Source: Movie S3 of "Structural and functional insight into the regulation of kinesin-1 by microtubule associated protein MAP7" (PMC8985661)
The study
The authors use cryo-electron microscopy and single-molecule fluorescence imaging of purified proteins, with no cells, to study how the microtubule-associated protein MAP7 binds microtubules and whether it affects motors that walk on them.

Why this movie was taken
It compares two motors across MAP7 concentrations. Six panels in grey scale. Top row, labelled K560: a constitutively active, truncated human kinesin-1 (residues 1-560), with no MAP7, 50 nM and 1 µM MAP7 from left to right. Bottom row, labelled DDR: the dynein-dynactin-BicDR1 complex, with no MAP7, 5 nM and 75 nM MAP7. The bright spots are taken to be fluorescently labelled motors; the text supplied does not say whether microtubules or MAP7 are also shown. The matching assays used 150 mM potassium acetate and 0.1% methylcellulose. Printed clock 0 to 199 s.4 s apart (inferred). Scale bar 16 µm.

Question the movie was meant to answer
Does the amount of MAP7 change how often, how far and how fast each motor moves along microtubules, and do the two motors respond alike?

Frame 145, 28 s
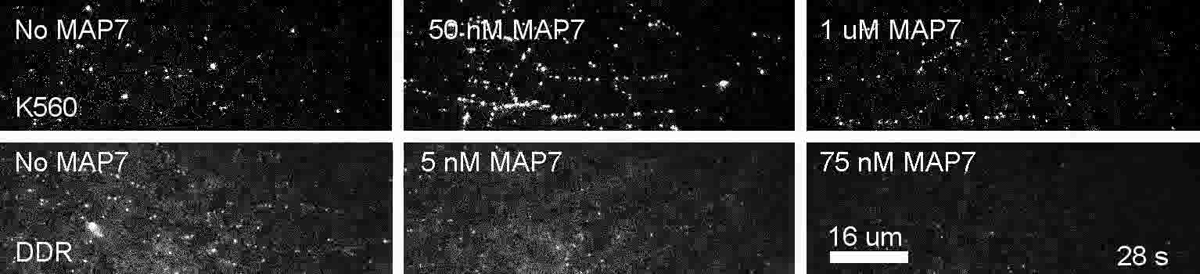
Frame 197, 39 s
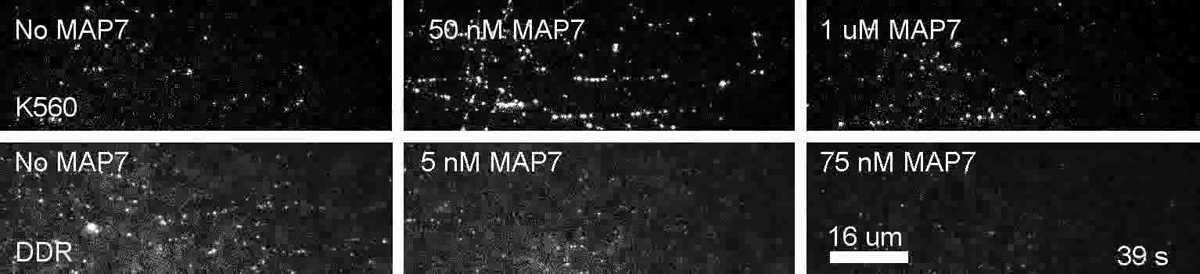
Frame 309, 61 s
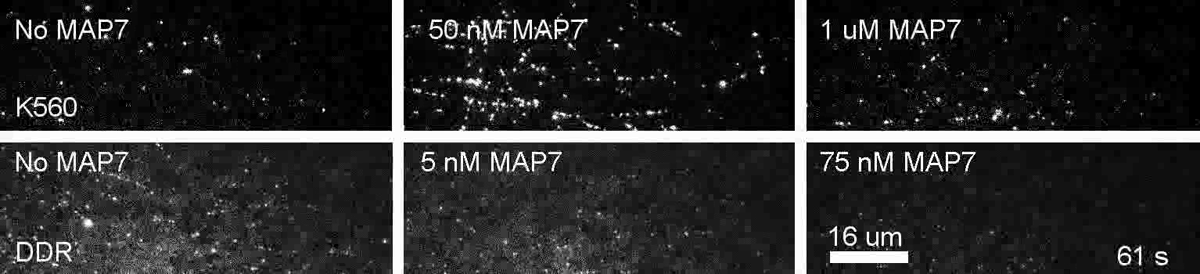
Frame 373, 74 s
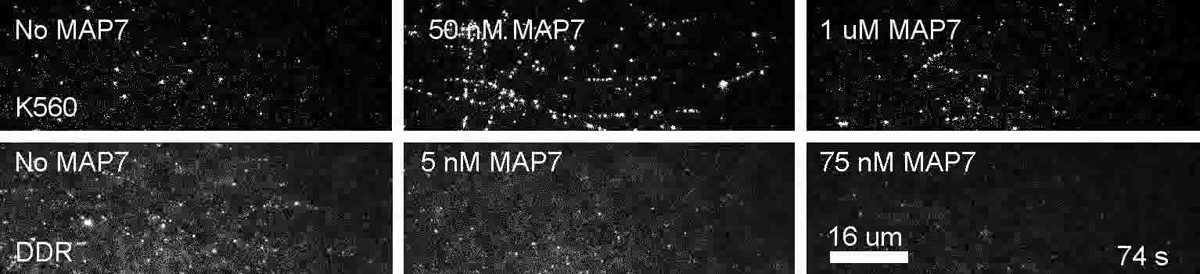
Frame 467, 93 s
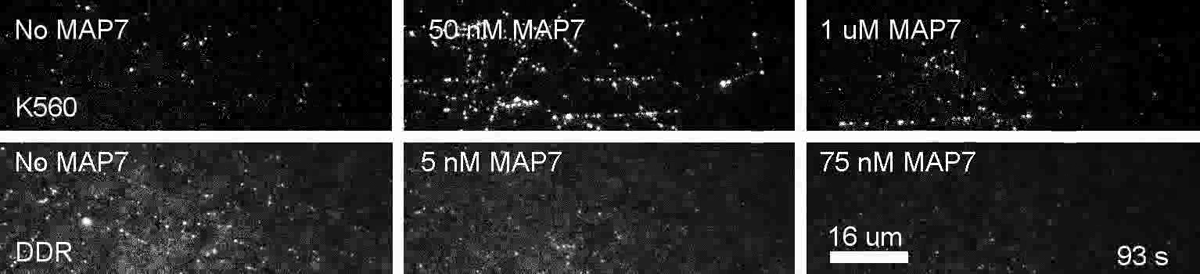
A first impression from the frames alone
Kinesins pass from one filament's end onto another through roughly a right angle, keeping their spacing. In the notes one motor does this at about 46 s, and two motors in file do it at about 84 to 88 s with their spacing kept, then walk to the fixed spot. Independent rebinding would not preserve spacing. Inference: MAP7 on the second filament might catch the stalk and let a motor bridge the gap. A single sharply kinked filament would look similar.

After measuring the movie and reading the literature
Kinesin motors turn a near-right-angle corner together
At one meeting point of two tracks, 8 of 13 arriving kinesin motors were followed at once by a motor leaving round an 84-degree corner, with spacing kept, but the movie cannot tell a jump between two tracks from a walk along one bent track, and a role for MAP7 is untested.

The decisive tests cannot be run on this movie: the microtubules are not labelled, and no panel without MAP7 has an end-on contact of the same shape with enough motors. What follows is a sound observation at one junction, with its cause open.

Kinesin-1 is usually said to walk straight over a crossing microtubule (stated in PMC3965211). The first reader saw motors in 50 nM MAP7 turn a corner and keep their spacing. That is there. The two tracks meet so that a motor turns by 84 degrees. Of 13 strong arrivals down the steep track, 8 are followed within one second by a motor leaving along the oblique track; shifted records give 1.9 on average and never 8. In four cases, separate line fits before and after the corner agree to about 0.3 s. The one pair in file is 2.58 s apart going in and 2.78 s coming out. Independent rebinding is excluded; the field is steady. One match, at 181 s, may be a motor coming straight from the right, and 5 of 13 arrivals have no matched departure.

Two filaments or one? The oblique track runs straight through and carries its own traffic, so one kinked filament does not explain everything. But the steep filament could bend and lie along the oblique one. Motors take the corner as reliably as the detector sees them walk straight elsewhere (8 of 13 against 62 of 123), without a pause. In Movie S5, without MAP7, a corner seems to appear when a loose filament end pivots at about 65 s. And at a second contact in the same panel the turn was not above chance.

MAP7 as a bridge has no support of its own. Among 123 arrivals at three other crossings in 50 nM MAP7, no turning route stood out, though a bridge should work there. Panels without MAP7 gave a few turning-like scores that I could not settle; if real, they would speak against a MAP7 role.

The paper uses this movie for run frequency, length and speed (Fig. 2), measures sideways jumps on one microtubule (Fig. 4), and only suggests switching at junctions. Its supplementary figures could not be seen. In cells, MAP7 was already shown to raise sharp turns of organelles pulled by the same kinesin fragment (PMC6133550). What is left as new is small: cornering by single purified motors, at one junction.

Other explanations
1. One bent microtubule lying along, or abutting, the oblique one: about 0.45. For: no pause, spacing kept, straight-passage reliability; in Movie S5 without MAP7 the straight arm at (140,352) goes empty at about 65 s and traffic follows a new upward arm, which looks like a loose filament end pivoting and making such a corner. Against: needs two filaments overlapping within about half a pixel, or a third meeting end to end in line.
2. MAP7 on the second filament catching the stalk: about 0.08, contained in the transfer explanation. For: consistent with tethering that the paper measures at nm scale on one microtubule. Against: of 123 arrivals at three 50 nM crossings, no turning route exceeded its chance mean by more than one event. Untested at end-on contacts without MAP7.
3. Independent unbinding and chance landing: below 0.02 (shift test and fitted times).
4. Drift, splice or repeated frames: below 0.01.

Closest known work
PMC6133550 (passages opened), the nearest: in COS cells full-length MAP7 raised sharp turns of mitochondria driven by kinesin-1 (1-560) from 1.39 to 2.44 per min, read as track switching; MAP7 lacking the kinesin-binding region did not. Same: motor fragment, MAP7, sharp turns. Left as new: cornering by single purified motors, at one junction, with timing and one spacing kept.
PMC3965211 (passages opened): single Kif15 switches at one in five crossings; it states, citing Ross et al. 2008, that kinesin-1 normally passes and rarely switches. Same: purified single motors at crossings. Differs: tetrameric motor, no MAP7. Ross et al. 2008 was searched for, not found, not opened.
PMC8985661 (source; text read): tethering on one microtubule; switching only suggested.
PMC6446838 (abstract opening only): MAP7 raises kinesin-1 landing and processivity.

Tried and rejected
Chance coincidence: rejected.
Measurements against the reading or undecided: second contact (755,34) in the same panel, horizontal to steep, not above chance. Crossings (612,80), (650,114), (667,25): no turning above chance in event matching; in the correlation some other pairs reach p below 0.05 (such as L to UL and LR to UL at the edge of the lag window, and LR to L), against the direction of traffic, which shows that the correlation alone gives false positives. Crowded area (517,102): NW to R 14 of 26 against 7.3, several filaments merge, not used. End-type contact (486,51): nothing above chance for a turn onto the steep track, 2 arrivals only.
1 uM MAP7: SE to NE at (926,62) 5 of 13 against 1.8, p 0.017, among many routes; not claimed.
No MAP7, S3: (294,33) 3 of 5 straight, no turn, too few; V at (190,72) ambiguous for a slow spot because the arms converge.
No MAP7, turning-like scores: S5 L to NE 11 of 23 against 4.9, explained by the moved filament; S5 R to steep at (346,360) 7 of 34 against 3.7, p 0.013, one of many routes, not followed up; S6 NW to L 6 of 10 against 1.9, exit shared with straight traffic and arrivals stop at a fixed spot, undecided; S6 SE to NW at (279,69) 2 of 5, p 0.05, not followed up. These leave turning without MAP7 open, which would count against a MAP7 role.

